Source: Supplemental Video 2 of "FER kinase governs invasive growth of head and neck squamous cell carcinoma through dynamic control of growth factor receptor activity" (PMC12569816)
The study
The authors grow organoids from patients' head and neck tumours, lower the amount of FER, a non-receptor tyrosine kinase, and test what FER does in growth factor receptor signalling and invasion.

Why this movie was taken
It is one of a pair comparing cells with and without FER knockdown. The cells are T4 FER-iKD, human tumour cells carrying a doxycycline (DOX)-inducible shRNA against FER, on collagen-coated slides. By file order and caption this is the movie without DOX, so FER is not knocked down; the frames carry no label confirming this. Cells were given EGF conjugated to Alexa-555, and the fluorescent EGF spots were tracked (IMARIS) as a proxy for receptor trafficking inside cells. One panel. A colour bar marked Time runs from blue to red; what the spot colours mean is not stated. The dashed outlines are drawn on and not explained. Clock 0:00 to 10:00, tracked for 10 minutes. Scale bar 10 µm.

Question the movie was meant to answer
How do EGF-containing spots move within these cells over 10 minutes, where, and how far?

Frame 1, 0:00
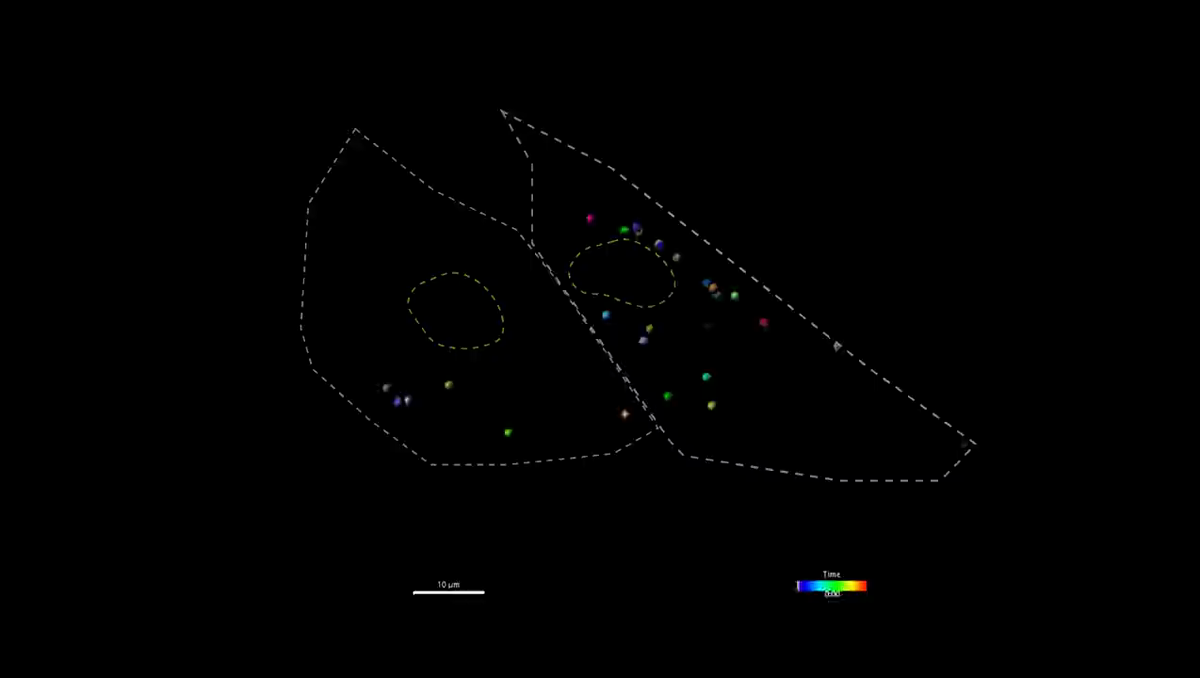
These human head and neck tumour cells take up EGF through its receptor, EGFR, and the Alexa-555 on the ligand lets receptor traffic be followed by proxy. In other epithelial cells, EGF binding activates EGFR and drives its endocytosis. Early endosomes then sort the receptor back to the membrane or on through late endosomes to lysosomes, with dynein and kinesins carrying the vesicles along microtubules. Active EGFR can keep signalling from endosomes, so routing helps set how long the signal lasts. The experiment asks whether FER influences this traffic; here FER should be at its normal level, going by the caption.

The drawn outlines probably mark two adjoining cells and their nuclei. At clock 0:00 EGF is already gathered into discrete puncta, about six in one cell and nearly twenty in its neighbour, so binding and probably uptake began before tracking. None lies inside a presumed nucleus. In the richer cell many sit within a few micrometres of the nucleus, as expected of internalised endosomes, while a few lie at or near the cell's edge and could still be at the surface. The other cell's puncta lie mostly on one side of its nucleus. The uneven load may reflect differences in EGFR level or uptake, or which spots were tracked. A single frame cannot show movement or identify compartments.

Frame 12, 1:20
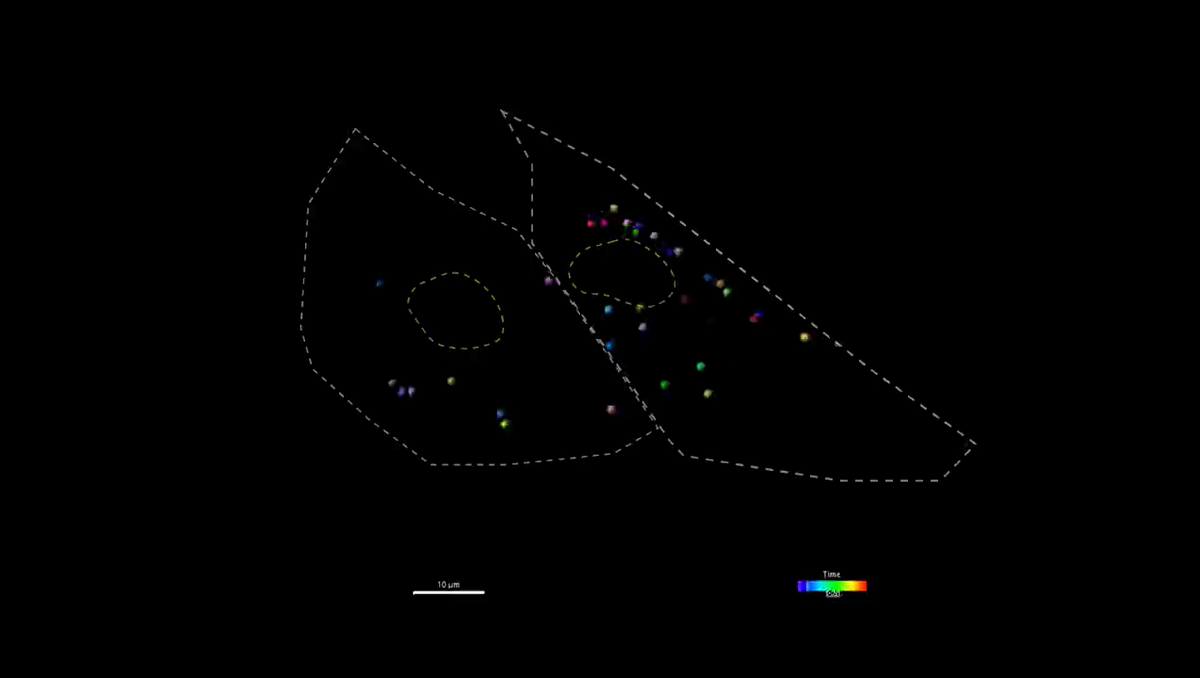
Most EGF-carrying vesicles made little net progress over these 80 seconds. Most puncta that can be followed shifted only about 1–2 µm, roughly 0.01–0.02 µm/s on average, whereas motor runs in other cells commonly approach 1 µm/s. These endosomes were therefore probably paused, tethered or shuttling back and forth, though fast runs between time points could be missed.

Many puncta in both cells moved the same way, toward the nucleus on one side but slightly away from it on the other. About 1 µm may therefore be cell or stage drift rather than inward transport. One punctum stands out: it travelled about 3 µm to the edge of a presumed nucleus, more consistent with active, perhaps dynein-driven, transport.

Visible puncta rose to about nine in one cell and the mid-twenties in its neighbour. Some newcomers lie by the shared border, compatible with fresh uptake, but others appear deeper. Focus changes or new track detection could also explain the rise.

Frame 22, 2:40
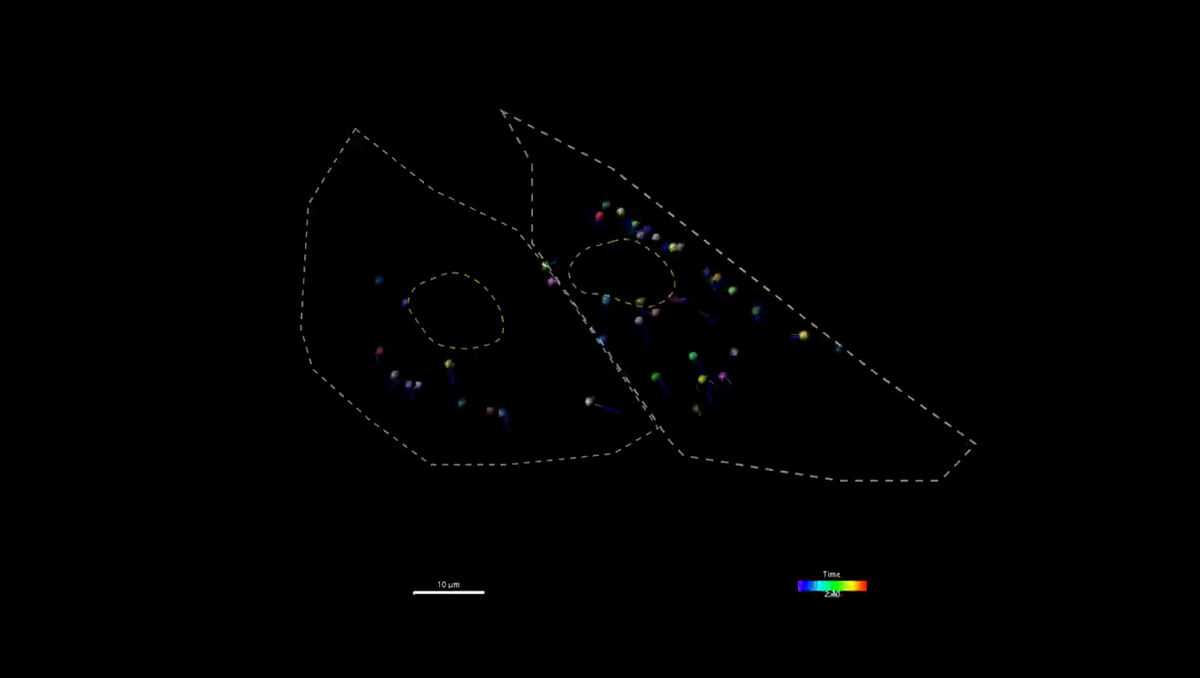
Part of the EGF-carrying population is now moving inward while the rest stays local, which suggests active endosome transport. In one cell, a punctum that started near the shared border moved about 3 µm deeper, leaving a nearly straight track. Its steady pace, roughly 0.04 µm/s, is slow for a continuous motor run, so it was probably dynein-driven transport with frequent pauses.

On the same side of both nuclei, several puncta moved about 1–2.5 µm nucleus-ward, whereas many beyond the nuclei barely shifted. That makes uniform drift a weaker explanation than in the last note, though local cytoplasmic flow remains possible. At the outer edge of the richer cell, another punctum went back and forth by nearly 2 µm and ended close to where it began. This fits alternating motors or a tether, unless tracking switched between neighbours.

Puncta now number about a dozen and nearly thirty. Some newcomers first appear deep in the cytoplasm, where focus or detection may explain them better than fresh uptake.

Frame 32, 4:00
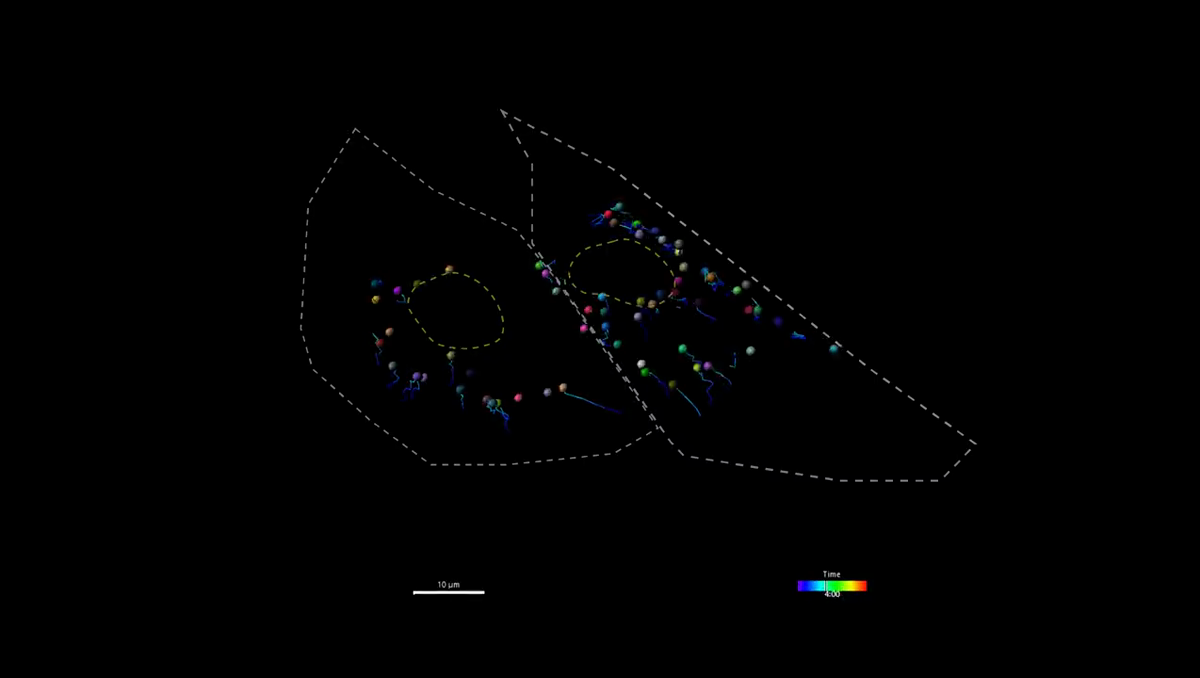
The inward-moving EGF vesicles kept going, so directed transport now looks like sustained delivery rather than a brief excursion. The punctum that set off near the shared border advanced another 4 µm at about 0.05 µm/s, for a nearly straight path of almost 10 µm in total. In the neighbour, a second punctum covered about 5 µm toward the nucleus, and others around it moved 1.5–2.5 µm the same way. Dynein probably hauls these vesicles along microtubules, with pauses keeping the average speed low.

Most puncta on the far side of the richer cell's nucleus moved little, and one near that cell's outer edge crept only about 1 µm inward before dropping out of view at 4:00. These differences further weaken whole-cell drift. Vesicles already beside the nucleus may have reached the microtubule-organising region, but no marker shows it.

Visible puncta rose to about twenty and nearly forty. Several appeared near the shared border, where continued endocytosis is plausible, but others first appeared beside the nuclei, so focus or detection still contributes.

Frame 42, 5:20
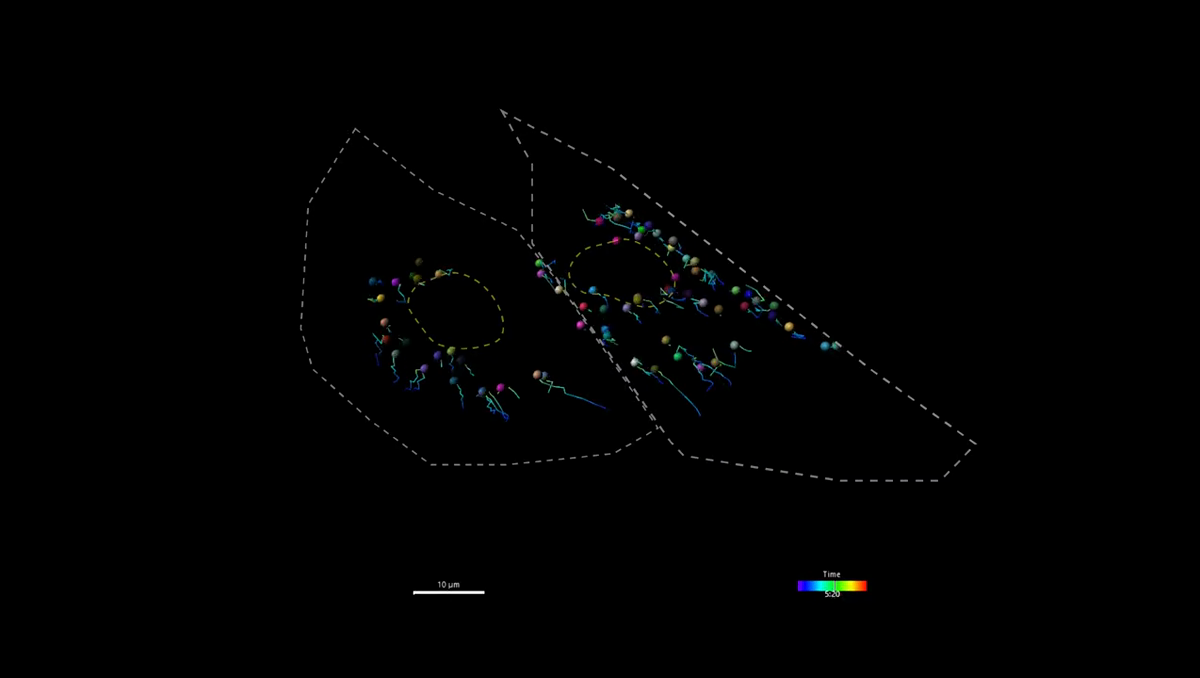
Inward EGF transport is becoming uneven rather than stopping: the leading vesicle slows while others run outward. The vesicle that left the shared border moved another 4 µm, about 3 µm of it in the first 40 seconds at 0.08 µm/s. It then slowed to about 0.03 µm/s, still about 7 µm from the presumed nucleus. A second punctum now lies within about 1 µm of it. Loss of dynein engagement, a tether or contact with another endosome could each explain the slowdown, and two spots lying close together do not show fusion.

In the neighbour, the long-running vesicle slowed less, covering just over 3 µm more toward the nucleus. Two vesicles near that cell's outer edge instead moved about 2.5 µm outward, probably through a plus-end motor such as kinesin, though linking errors are possible. On the nucleus's far side, a newly tracked punctum moved about 3 µm in 40 seconds to join a cluster, so active transport continues there too. Most vesicles beside the nuclei stayed local.

Visible puncta hold near twenty and forty, so the earlier rise has levelled off, possibly because new arrivals balance lost tracks.

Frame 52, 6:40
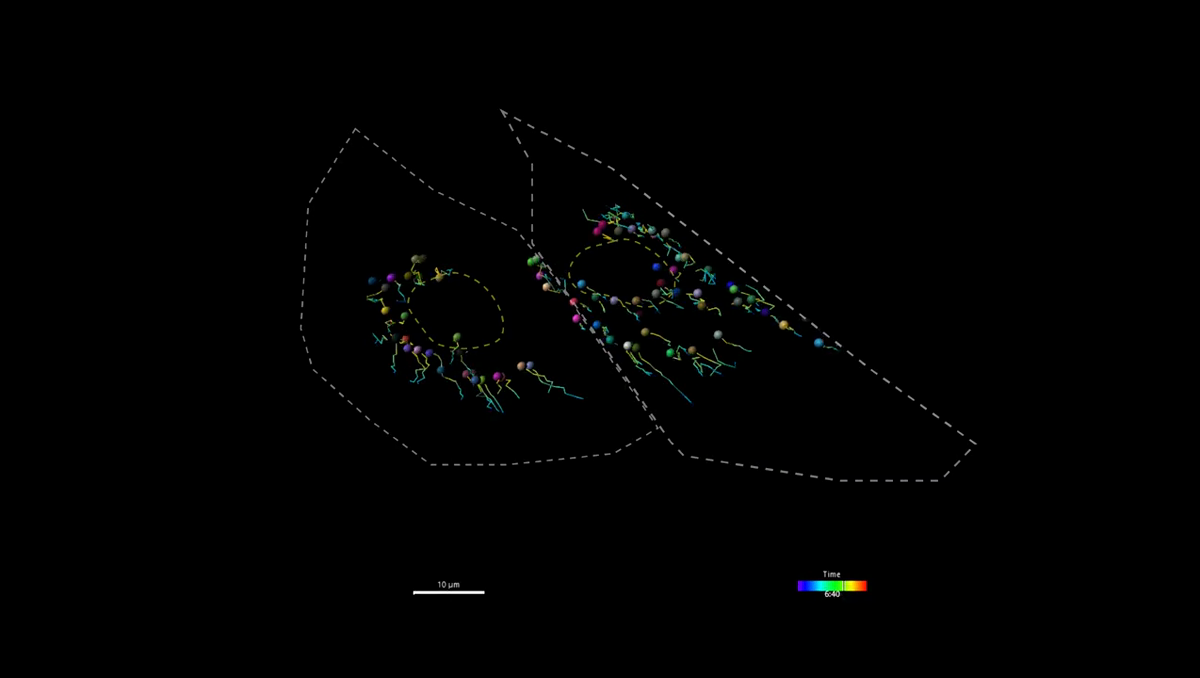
EGF-carrying vesicles are still moving inward, and in the richer cell the pace has picked up: those on the near side of its nucleus moved about 3 µm, against about 1 µm in the previous 80 seconds. The vesicle that left the shared border kept its reduced, steady pace of 0.03 µm/s for another 2.5 µm, with its neighbour about 1 µm away. They may be tethered, share a microtubule or be carried by the same flow. In the richer cell, the long-running vesicle advanced about 4 µm and drew up beside another that moved 2.5 µm; two others below the nucleus gained about 3 µm. The two that had run outward turned back by about 3 µm, as expected of opposing motors. Dynein probably drives the longer inward moves.

Vesicles near the shared border shifted 1–2 µm in the same general direction, some crossing the fixed outline. The border itself probably moved, rather than EGF passing between cells, so part of the inward displacement may be cell movement or flow. The outermost vesicles in the other cell did not follow uniformly, which argues against stage drift alone.

Several puncta, most of them in the richer cell, now overlap the presumed nuclei, probably lying above or below them unless the nuclei have moved under the fixed outlines. Puncta numbers changed little.

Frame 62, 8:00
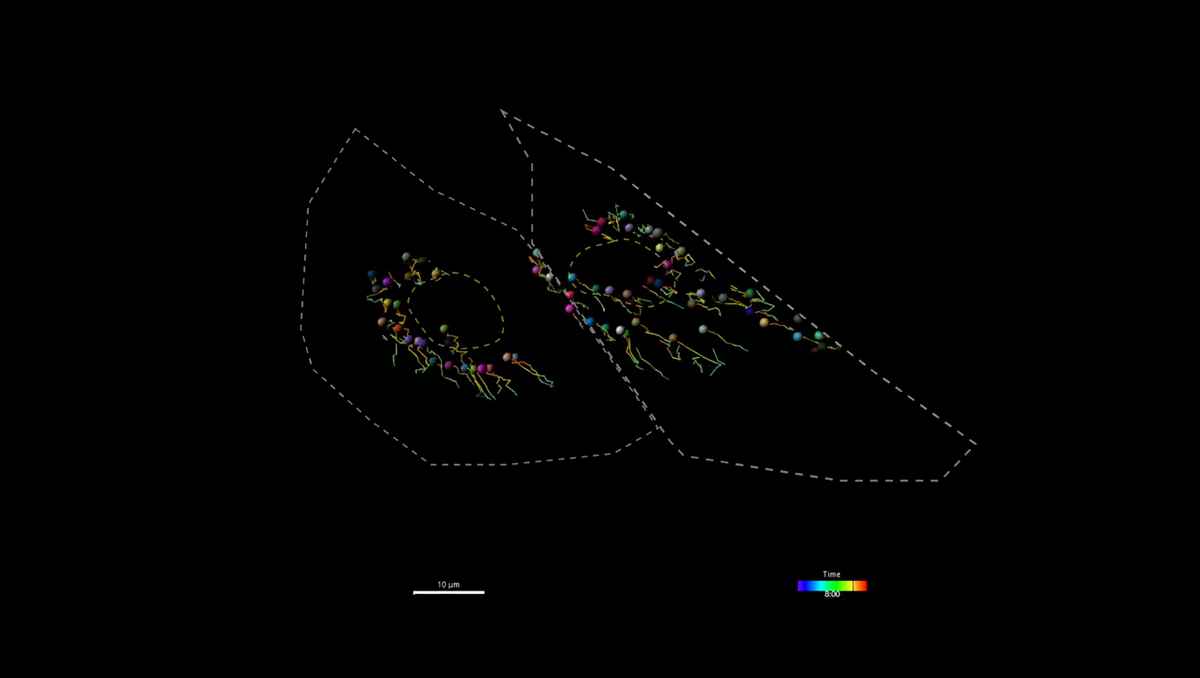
EGF vesicles are still converging on the nuclear region, and the inward movement now includes the richer cell's outer edge. Two vesicles there advanced about 3 µm, and another by the presumed nucleus's lower flank did the same. In the less loaded cell, the vesicle that left the shared border and its close companion each gained about 2.4 µm at a steady 0.03 µm/s.

About three-quarters of the vesicles that can be followed, in both cells, share one general heading. It points toward the nucleus for those on the near side but along or away from it on the far side, so it is not purely nucleus-directed. Movement of the two cells or cytoplasmic flow therefore probably adds to dynein-driven transport. Uniform stage drift cannot explain it all, because vesicles at the outer edge moved about 2 µm while most on the far flank of the same cell's nucleus moved about 0.5 µm. On that flank one vesicle went nearly 2 µm out and back, suggesting opposing motors or a tether.

Three or four puncta newly appeared at the richer cell's outer edge, compatible with fresh uptake or entry into focus. Others disappeared, leaving totals similar; lost tracks do not show degradation.

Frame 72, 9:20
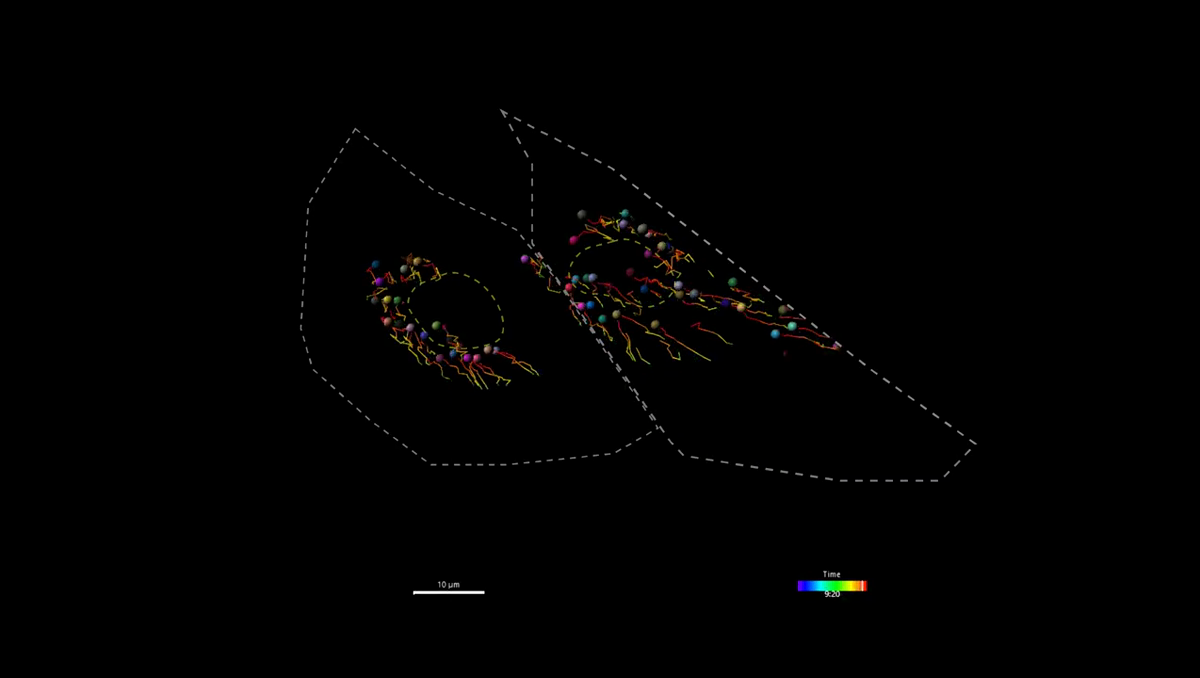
EGF vesicles are now being delivered to the nuclear region. The vesicle that left the shared border gained another 3 µm with its companion, at about 0.04 µm/s, and reached the edge of the presumed nucleus nearly 22 µm from where it began. In the richer cell, a file of vesicles running in from the outer edge advanced 3–4 µm, faster than before. Long, aligned paths fit dynein transport along microtubules.

Several vesicles now bunch at the end of that nucleus nearest the neighbour, having slid along or across it. On its far side, two moved about 3 µm the same way and past it, about half of that in the last 20 seconds. The vesicles' target may therefore be an unmarked juxtanuclear site rather than the nucleus itself, or cytoplasmic flow or cell movement carries them. The nearly stationary vesicles in both cells argue against uniform drift.

Puncta fell to about thirty in the richer cell, which may reflect focus loss, merged spots or ended tracks.

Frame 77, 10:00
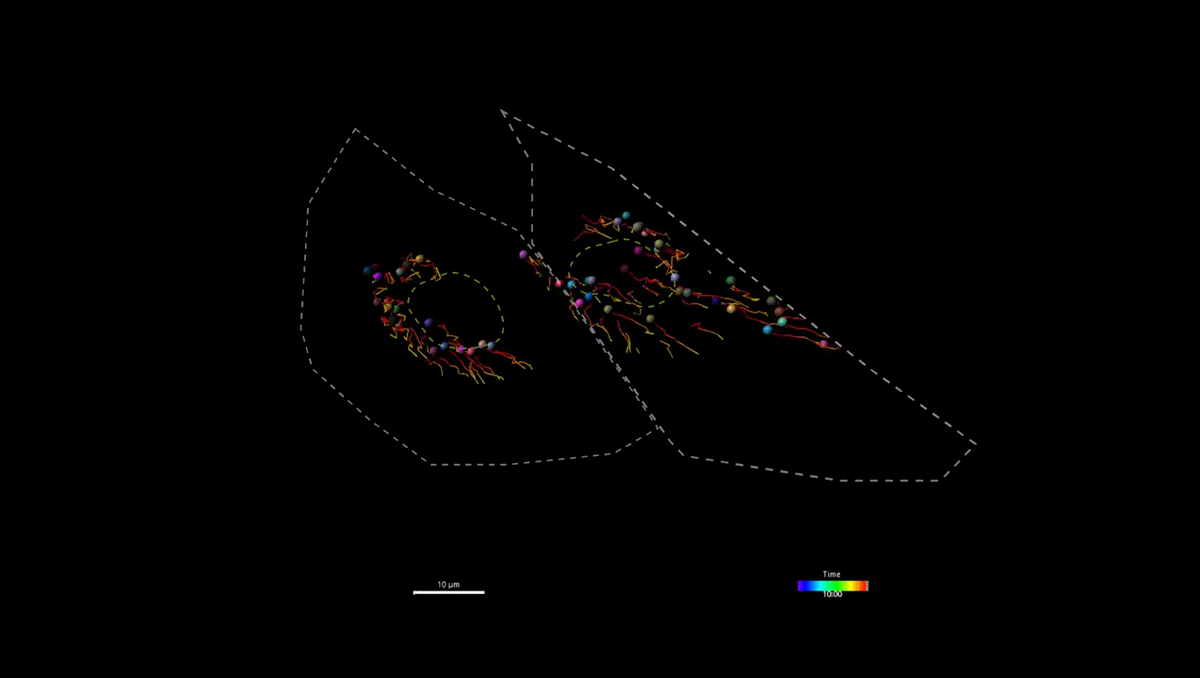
EGF vesicles are still gathering at the nuclei as the record ends, but the longest traveller is slowing. It and its companion gained only about 1 µm in 40 seconds (roughly 0.02 µm/s, half the last pace) and remain at the nuclear edge, perhaps because their transport is pausing or crowded there. The file entering from the richer cell's outer edge kept moving, each vesicle gaining 1–2 µm.

Several vesicles at that cell's nuclear end crept further toward the neighbour, one reaching the fixed border outline. Cell movement or flow therefore probably adds to dynein-driven transport, although a few nearly stationary vesicles argue against uniform drift. The two that had passed the far side of the nucleus are no longer tracked, so their destination is unknown.

Over ten minutes, local shuttling coexisted with slow, sustained inward runs of up to about 22 µm. This is consistent with endosomal maturation, but shows neither degradation nor recycling, and FER's role needs the knockdown comparison.

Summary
These tumour cells take up fluorescent EGF and gather most of it around their nuclei over ten minutes. In other epithelial cells, EGF-bound EGFR is internalised into endosomes that motors carry along microtubules before recycling or degradation; dynein drives most long inward moves of early endosomes (PMC3167862). Here EGF was already in discrete puncta at 0:00, and most of those that could be followed barely progressed by 1:20. By 2:40 some moved steadily inward while others stayed local or went back and forth. Visible puncta more than doubled by 4:00, through fresh uptake, focus or track detection, then levelled off. Inward movement continued with pauses at 0.02–0.08 µm/s, probably dynein-driven, with cell movement or flow adding to it. It quickened after 5:20, and from about 7:20 a file of vesicles advanced from the richer cell's outer edge. By 10:00 vesicles bunched beside both presumed nuclei, and the regions facing the lower margins held few. No marker identifies the compartments, so maturation, recycling and degradation remain undetermined.

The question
Partly answered. EGF spots moved mainly from the periphery and shared border toward the nuclei, slowly and with pauses. The longest traveller covered about 22 µm, from beside the shared border at 0:00 to the nuclear edge by 9:20–10:00. Several others gained 5–12 µm, while many on the outer flanks of the nuclei shifted only a few micrometres. Frames 2:40, 5:20, 8:00 and 10:00 show this best. Incomplete tracks and probable whole-cell movement prevent exact intracellular distances, and the fixed outlines cannot correct for it. The spots' identity is also unknown. In the companion movie, by caption the knockdown, spots followed for at least four minutes moved a median of about 2 µm net, against 5.5 µm here, with no gathering at the nuclei. That fits FER supporting inward EGF traffic, but it is one field each, and cell movement here could add to the difference.

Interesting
1. Vesicles in both cells share a heading, and some run along or past a nucleus toward the neighbour. The cells may be migrating or contracting together, adding to motor transport. Moderately sure. Image membrane, nuclei and microtubules together, subtract cell motion, then inhibit dynein or myosin II.

2. Two EGF vesicles in the less loaded cell travelled within about 1 µm of each other from 5:20 to 10:00, slowing together at the nuclear edge. They could be tethered, on one microtubule, or carried by flow. Confident of the pairing, unsure of the cause. Test with faster, super-resolved imaging of Rab5, Rab7 and microtubules.

3. The cytoplasm toward both cells' lower margins emptied of EGF spots, with little replacement after 5:20. Uptake there may have fallen as surface EGFR or EGF ran low, or those edges may have retracted. Low confidence, because only tracked spots are visible. Label surface EGFR and membrane, and compare an EGF pulse with continuous EGF.

